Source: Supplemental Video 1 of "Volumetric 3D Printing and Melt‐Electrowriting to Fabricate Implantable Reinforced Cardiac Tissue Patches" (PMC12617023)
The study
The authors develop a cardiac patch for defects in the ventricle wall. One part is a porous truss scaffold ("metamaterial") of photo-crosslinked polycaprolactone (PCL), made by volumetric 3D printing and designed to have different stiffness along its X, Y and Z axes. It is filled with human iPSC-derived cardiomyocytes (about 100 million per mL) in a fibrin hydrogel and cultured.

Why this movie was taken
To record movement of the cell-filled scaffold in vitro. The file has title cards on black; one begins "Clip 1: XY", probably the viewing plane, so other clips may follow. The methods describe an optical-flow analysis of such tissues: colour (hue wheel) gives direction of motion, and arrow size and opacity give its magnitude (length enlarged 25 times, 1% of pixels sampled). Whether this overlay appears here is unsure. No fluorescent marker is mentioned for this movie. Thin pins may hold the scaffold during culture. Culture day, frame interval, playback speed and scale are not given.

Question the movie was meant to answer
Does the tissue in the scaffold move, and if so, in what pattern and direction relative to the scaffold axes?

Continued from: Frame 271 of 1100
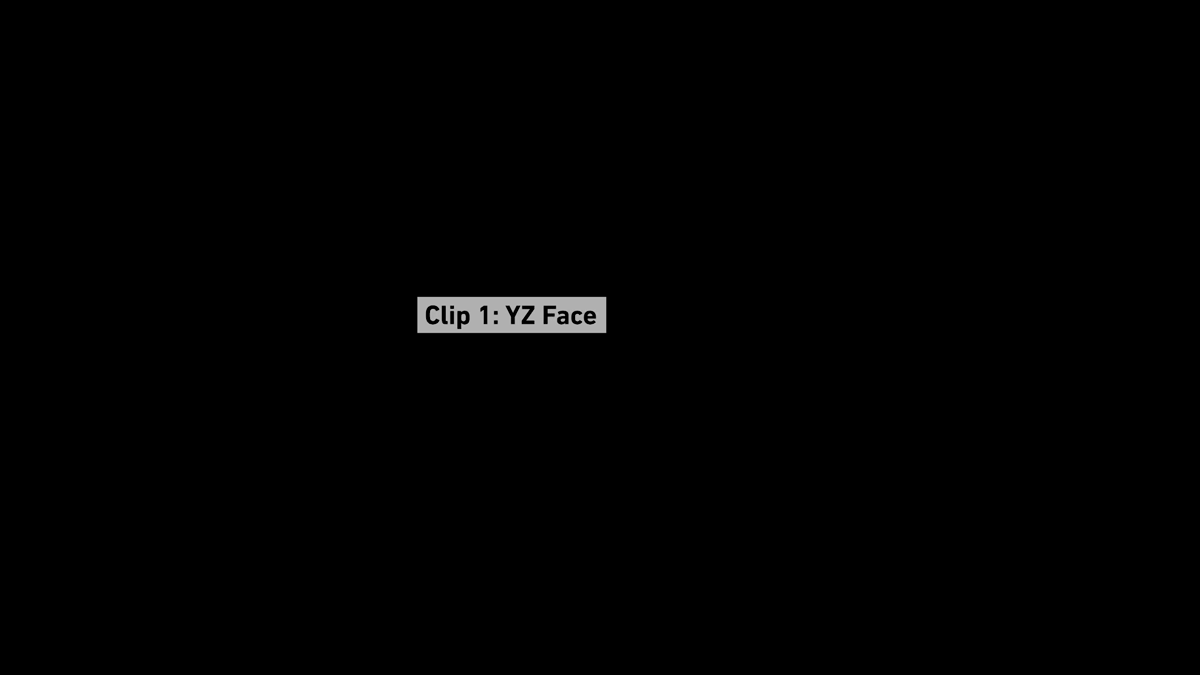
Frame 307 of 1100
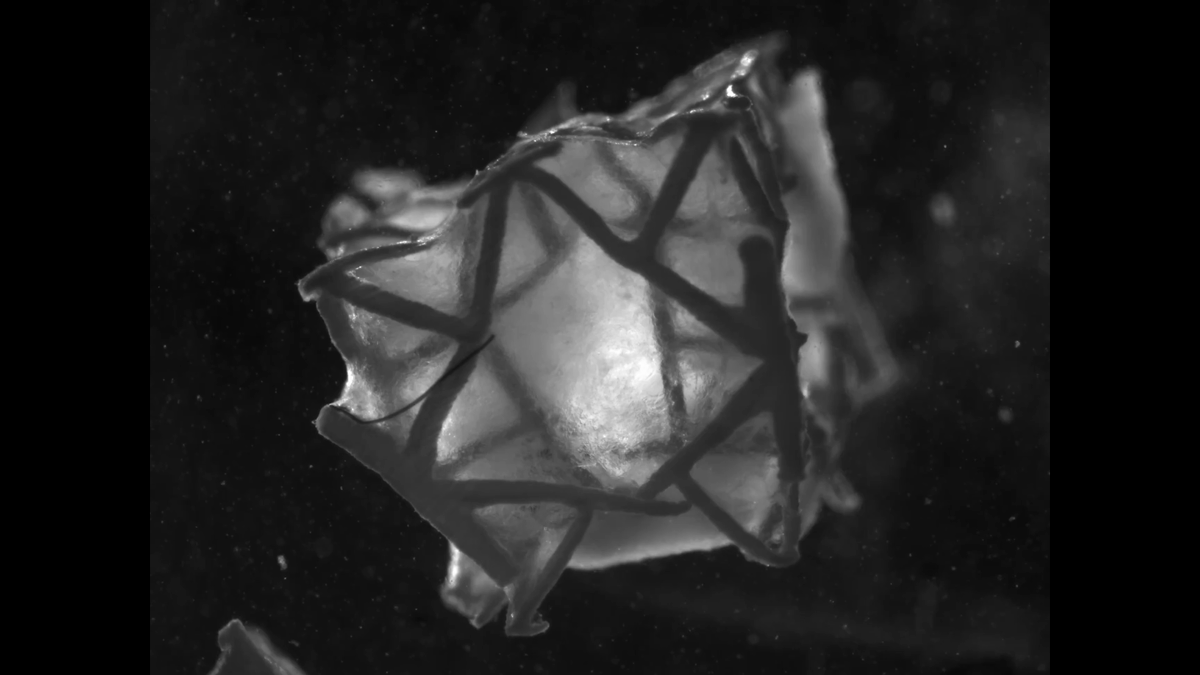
The engineered heart muscle finally appears, filling the pores of its truss as a continuous, light-scattering tissue held between darker PCL struts. Cells and fibrin both scatter light in this unlabelled view, so brightness cannot separate them or show which cells are alive. No motion arrows are overlaid.

The tissue reaches the struts around most pores, which gives the cardiomyocytes a path for passing force to the scaffold. At one side its free edge curves inward between two strut ends, as a gel does when its cells pull on it while the struts hold it at the corners. This suggests slow compaction before filming, although the way the gel was cast could leave the same shape. The fine fibrous texture at one end of the large central pore may be aligned matrix or cells, which would favour pull along that line.

With only one view of the tissue, neither beating nor rest can be scored yet.

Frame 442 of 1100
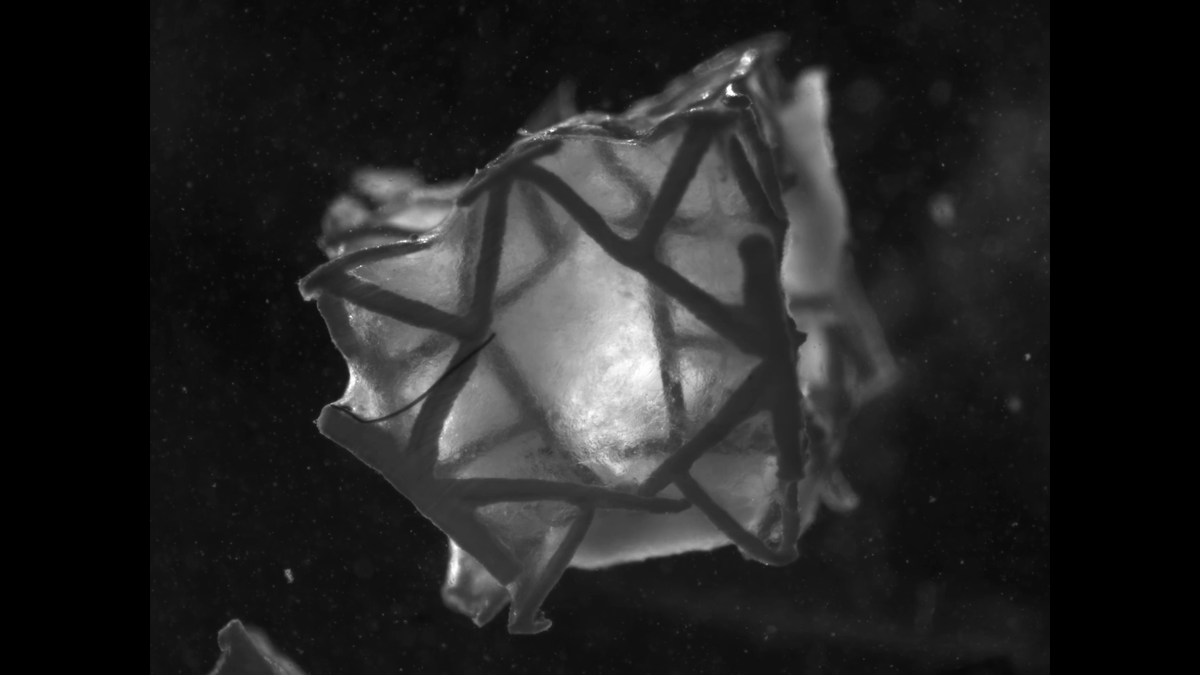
The cardiomyocytes are beating. Six contractions fall in this interval, about 25 frames apart, and the tissue is at the peak of the sixth as it ends. Each takes about 6 frames to develop and 8 to 10 to reverse, followed by a quiet pause. Slower recoil is usual in heart muscle, where calcium has to be pumped away before myosin lets go.

The pull is mainly inward. The strut ends at the two lower corners draw together by about 1.6% of their spacing, and the pore beside the curved free edge moves toward the centre. The thick lower strut travels about as far as the fibrous tissue in the central pore, roughly 0.6-0.7% of the construct's width, so the muscle carries PCL with it instead of sliding past it. The upper front struts move less than half as far and all the same way, so each beat probably also shifts or tilts the whole front.

Specks in the medium drift steadily and a separate object nearby stays put, so neither flow nor camera movement explains the beat. All regions move within about two frames of each other, as coupled muscle would, although struts could also pass motion on mechanically. Any preference for Y or Z stays open, because the axes within the face are not marked and some motion may be along X.

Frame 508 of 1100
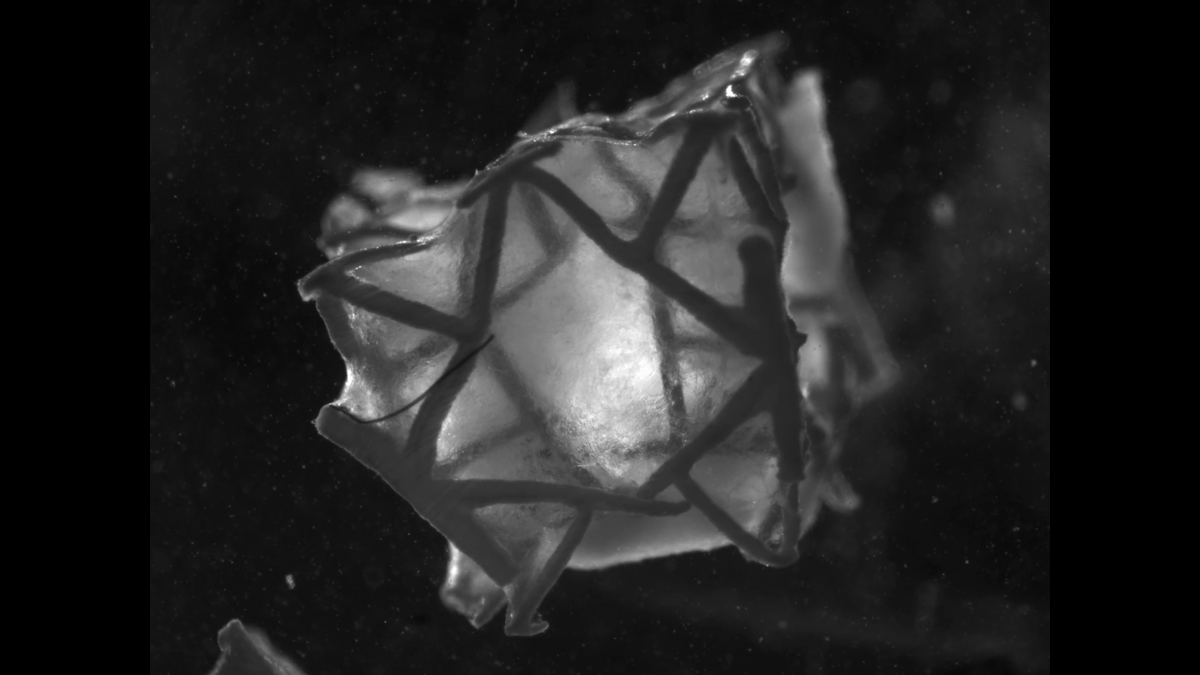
The cardiomyocytes keep beating: the sixth contraction relaxes, then two more follow, peaking near frames 466 and 490. The tissue is back at rest by about frame 499 and stays quiet to the end. The beats keep the same spacing, about 25 frames, and much the same size, so this is a regular rhythm and not drift. In other work, fibrin-based human engineered heart tissue made from stem-cell-derived cardiomyocytes also beat spontaneously and regularly, at 40-70 beats per minute (PMC3197640). No rate can be given here without the frame interval.

At each relaxation the fibrous tissue in the central pore and the strut ends along the lower edge return almost exactly to where they were. The fibrin and PCL therefore behave elastically, storing some of the work of shortening and giving it back once calcium is pumped away and myosin releases actin.

The upper end of the rear tissue panel swings away from the front struts at each contraction and back at relaxation, while its middle moves much less. The deeper layers therefore move differently from the front face, so tilting or motion along X probably contributes as well as shortening in this plane.

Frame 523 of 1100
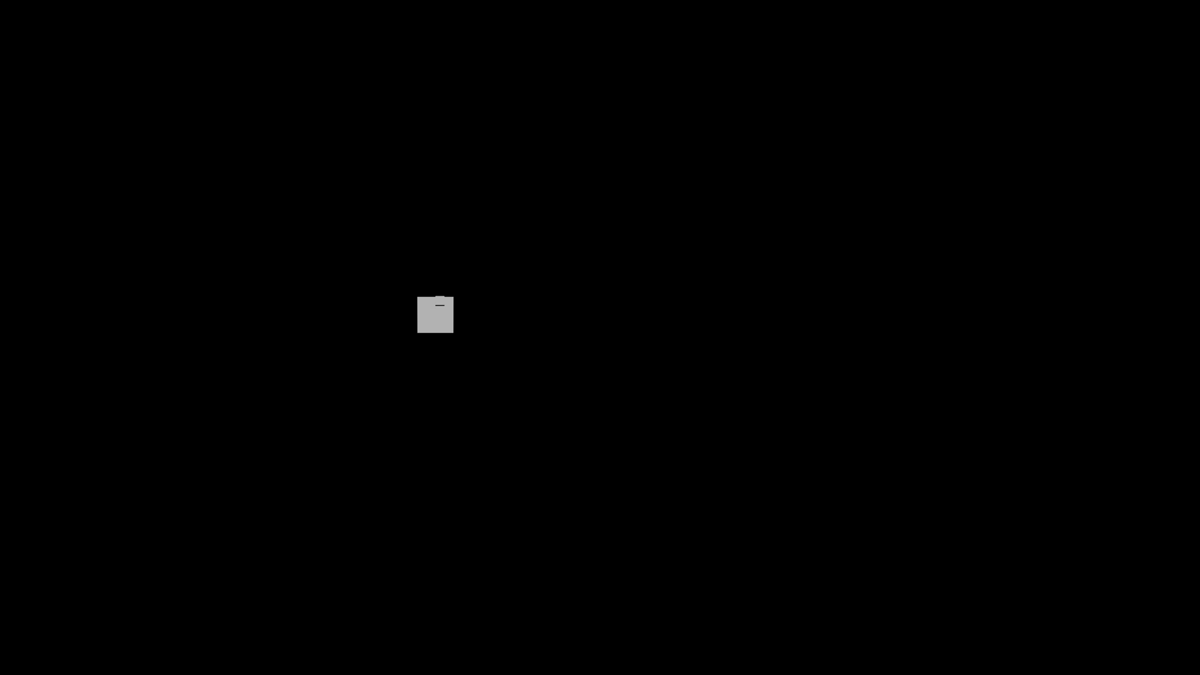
The heart muscle has left view, so its cardiomyocytes cannot be followed here; the first clip ended with the tissue relaxed after its eighth beat. The pieces that close into a solid square repeat the opening of the first clip's card, so they are a title graphic and not tissue compacting. By the announced order, the next clip is probably the XZ face.

The YZ clip shows regular contraction and recoil that draws the lower strut ends together and shifts the whole front a little. Part of that could have been tilting, or motion along X, toward or away from the viewer. An XZ view could test this: if cells shorten or bulge along X, tissue and strut ends should shift sideways within the plane and then return. Little movement along X would instead favour pull mainly within YZ, provided the cells beat with similar strength in both recordings. Which axis, if any, is preferred remains unproven.

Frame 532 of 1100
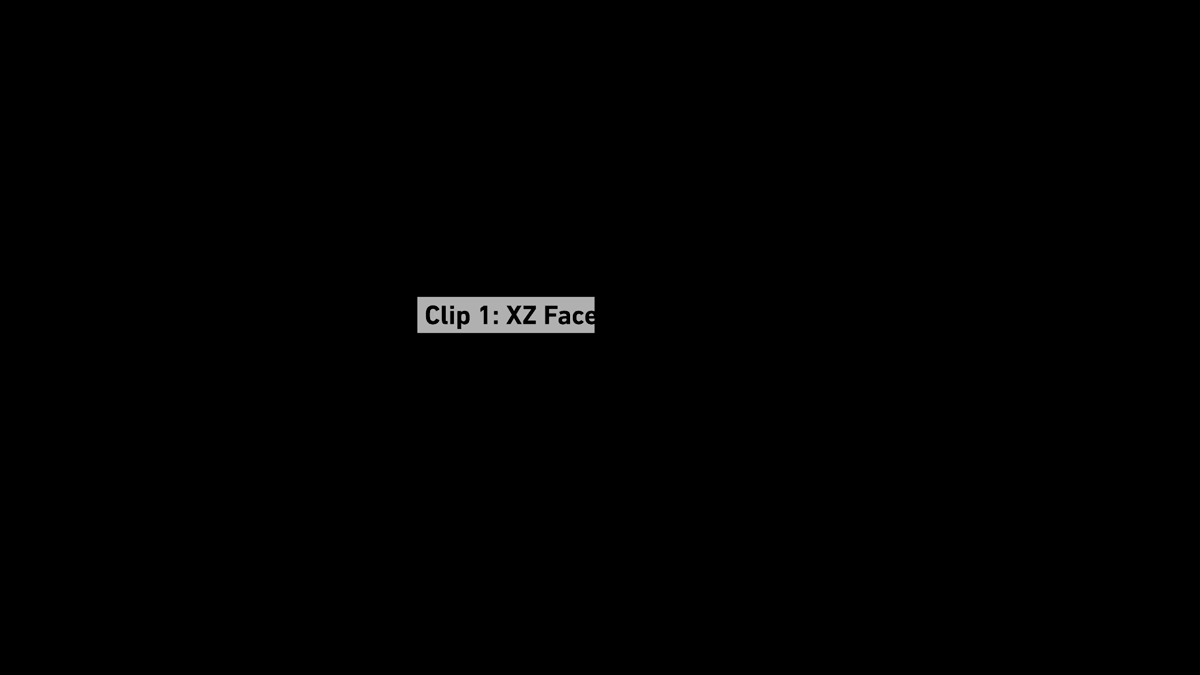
The heart muscle is still out of view, so its cardiomyocytes cannot be scored as contracting or resting here. The growing label now reads "Clip 1: XZ Face", which confirms my guess that this face comes next. It repeats the number 1 although this is the second clip, probably a labelling slip, so it does not show whether both faces were filmed in one session.

That matters because cardiomyocytes generally beat more slowly, and clear calcium more slowly, as they cool outside the incubator. The Z axis, shared with the first clip, offers a partial check: if the tissue moves about as far along Z in both views, similar beat strength becomes more plausible, and movement along X can be compared more fairly with movement along Y. If Z movement differs, cell state, scaffold depth in focus or pinning could explain it as well as truss stiffness.

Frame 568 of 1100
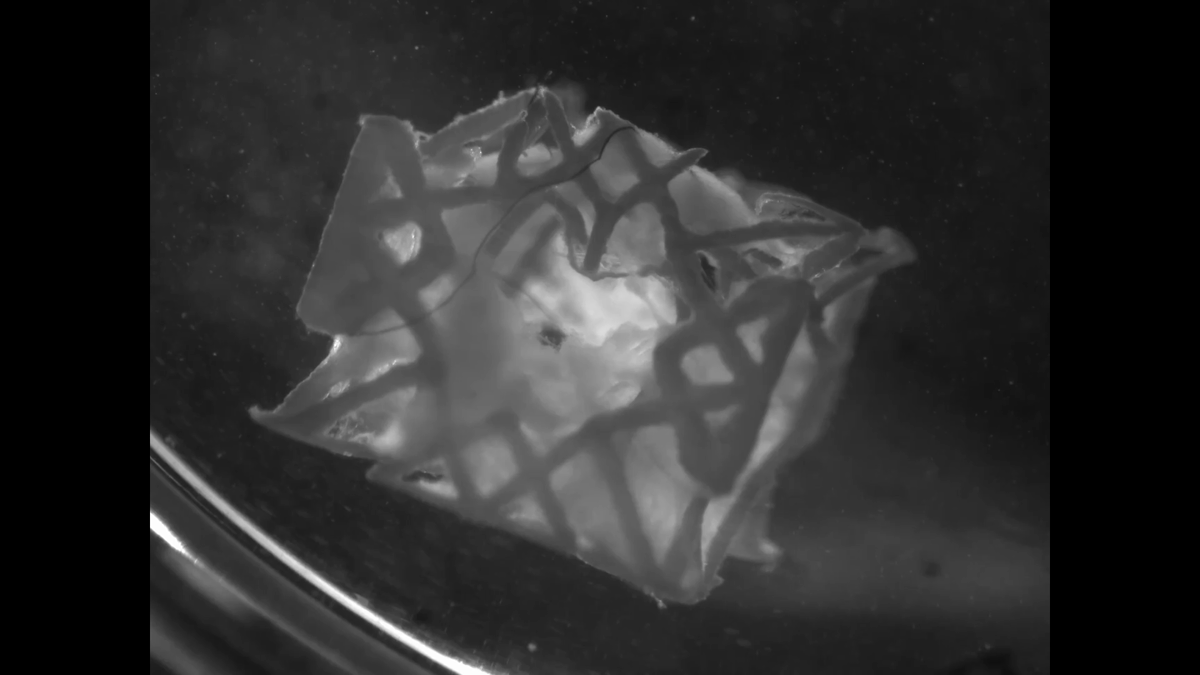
The heart muscle is back in view, now on its XZ face, and fills most pores with light-scattering tissue that reaches the PCL struts. Its cardiomyocytes therefore have a path for loading the scaffold along X and Z, but one view cannot show whether they are shortening or at rest.

The filling is uneven. The central pore holds a brighter, folded mass, probably thicker or denser tissue, while small dark gaps separate tissue from struts in a few outer pores. Cells compacting the fibrin could have pulled it off the PCL there, although incomplete casting or handling would leave similar gaps. Beside such gaps, cells could shorten without bending the strut, so uneven attachment could imitate directional stiffness.

Some upper struts are curved, but without their printed shape this cannot be credited to muscle tension. No pins are visible, so a beat must show as regions moving relative to one another, then returning.

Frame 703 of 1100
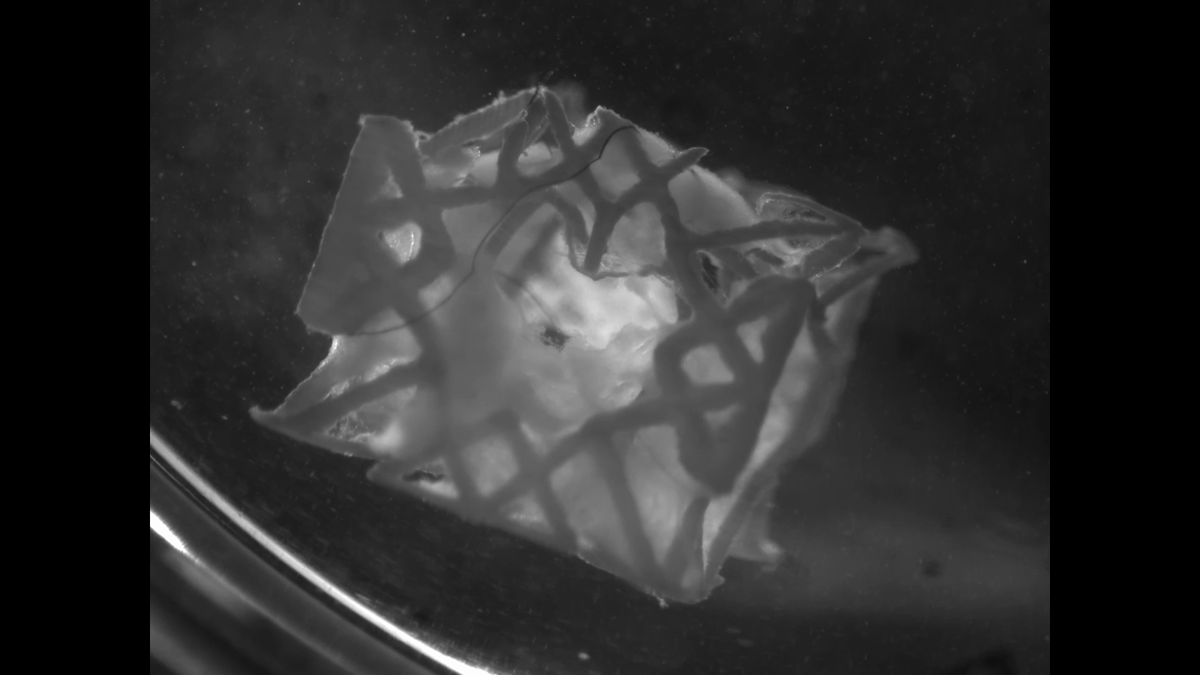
The heart tissue is beating on the XZ face too, but with small excursions. Four contractions fall in this interval, peaking near frames 597, 627, 661 and 691, about 31 frames apart, and each returns to rest. The struts on one side move toward the centre by about 0.2% of the construct's width and the far corner opposite moves slightly to meet them, so the two sides draw together by about 0.3%. The lowest corner hardly moves. The folded mass in the central pore, with its dark spot, shifts the other way from most struts, as expected if softer tissue is pulled against a stiffer frame, although a focus change may add to its motion.

The dish wall holds still and specks in the medium drift steadily, so neither camera movement nor flow makes the rhythm.

Beats are further apart than the 25 frames seen on YZ. At half height, each contraction fills about 36% of the cycle on both faces, so slower beating and a different frame rate would both fit. The smaller movement could mean greater stiffness in this plane, more shortening out of it, poorer attachment beside the gaps, or simply a different magnification.

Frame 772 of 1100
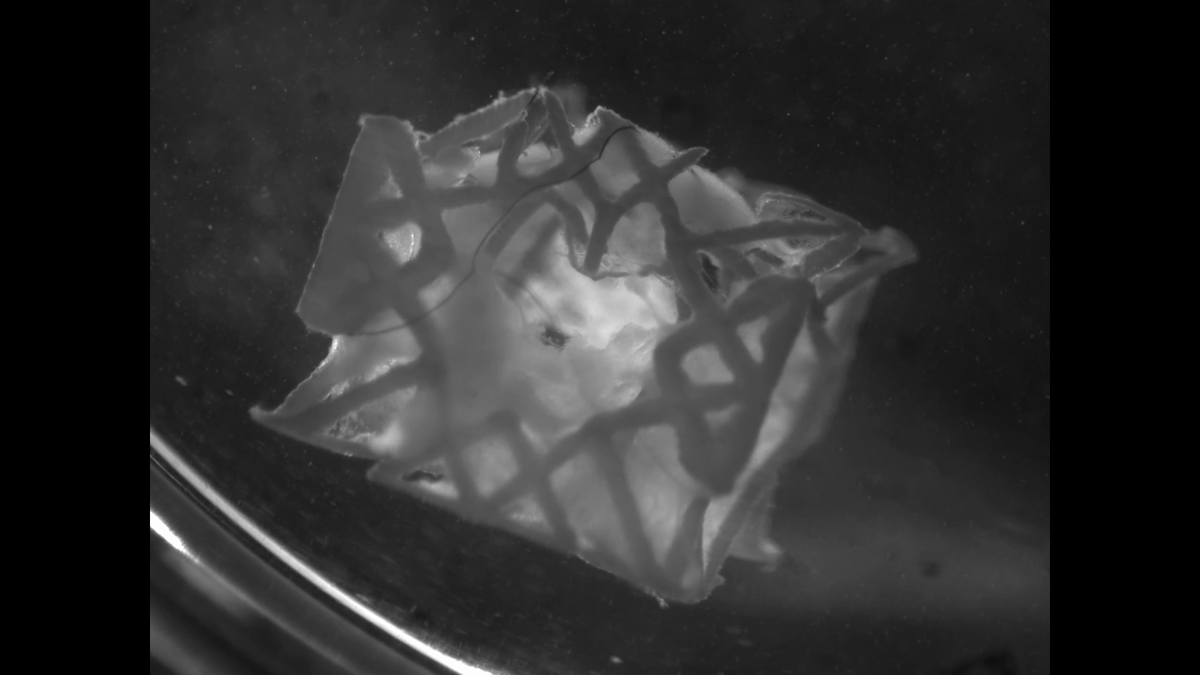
The heart muscle on the XZ face contracts twice more, peaking near frames 723 and 753, and has relaxed by about frame 765. The size and the spacing, about 31 frames, match the four earlier beats, so the rhythm is steady within this clip. The side struts again move inward by about 0.2% of the construct's width and the folded central mass again shifts against them before both return. No regular beat is skipped and no extra one appears.

Such small excursions are easily missed when views happen to fall in the pauses, which take up most of each cycle. The muscle is therefore active and coordinated, but what reaches the PCL in this plane is slight. The cells may pull weakly here, or the struts may resist them well; displacement alone cannot separate force from stiffness. Specks in the medium keep drifting one way without following the beat.

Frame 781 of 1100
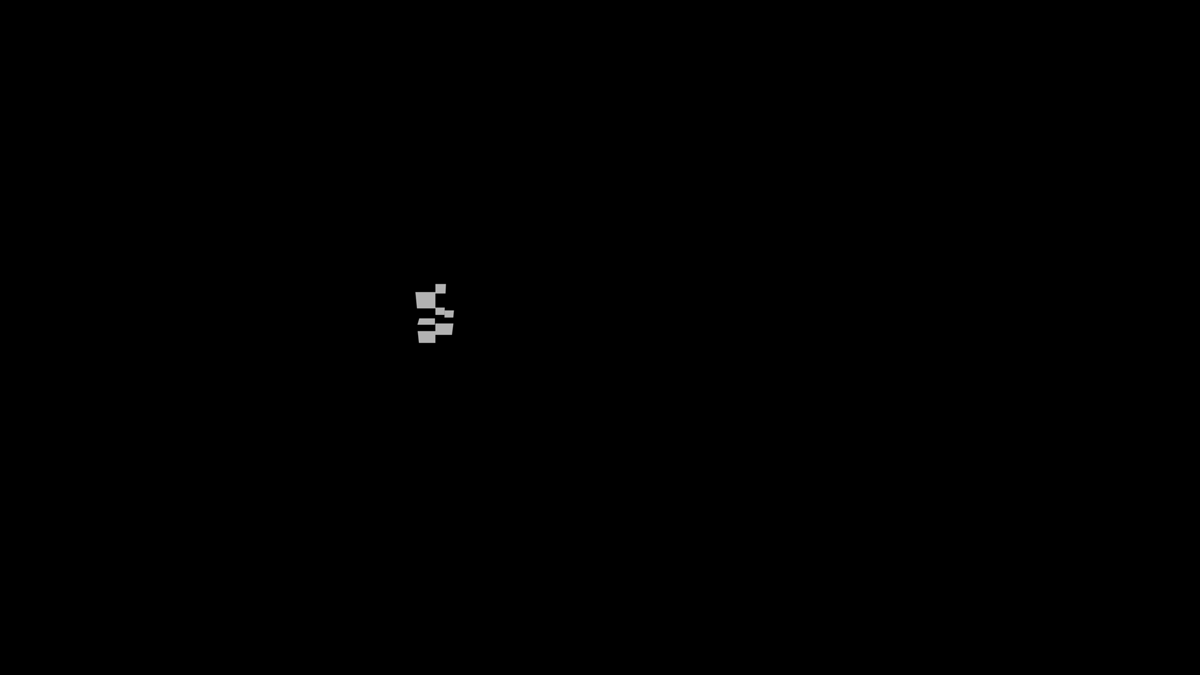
The heart muscle has left view again, and the XZ clip ended with the tissue relaxed after its sixth beat. The few blocks now forming match the start of the earlier cards and are not tissue; by the announced order, the XY face probably comes next.

The two clips together show that the cardiomyocytes beat regularly and deform the construct on both faces, more visibly on YZ than on XZ. This does not single out Y. The faces do not mark which in-plane direction is which axis, magnification may differ, and a construct lying free can tilt or shift as it contracts and so exaggerate the movement in one view.

The XY view can add to this: strut ends drawing together would show true shortening in that plane, whereas all points turning or shifting together would show the construct being moved bodily by its own beat.

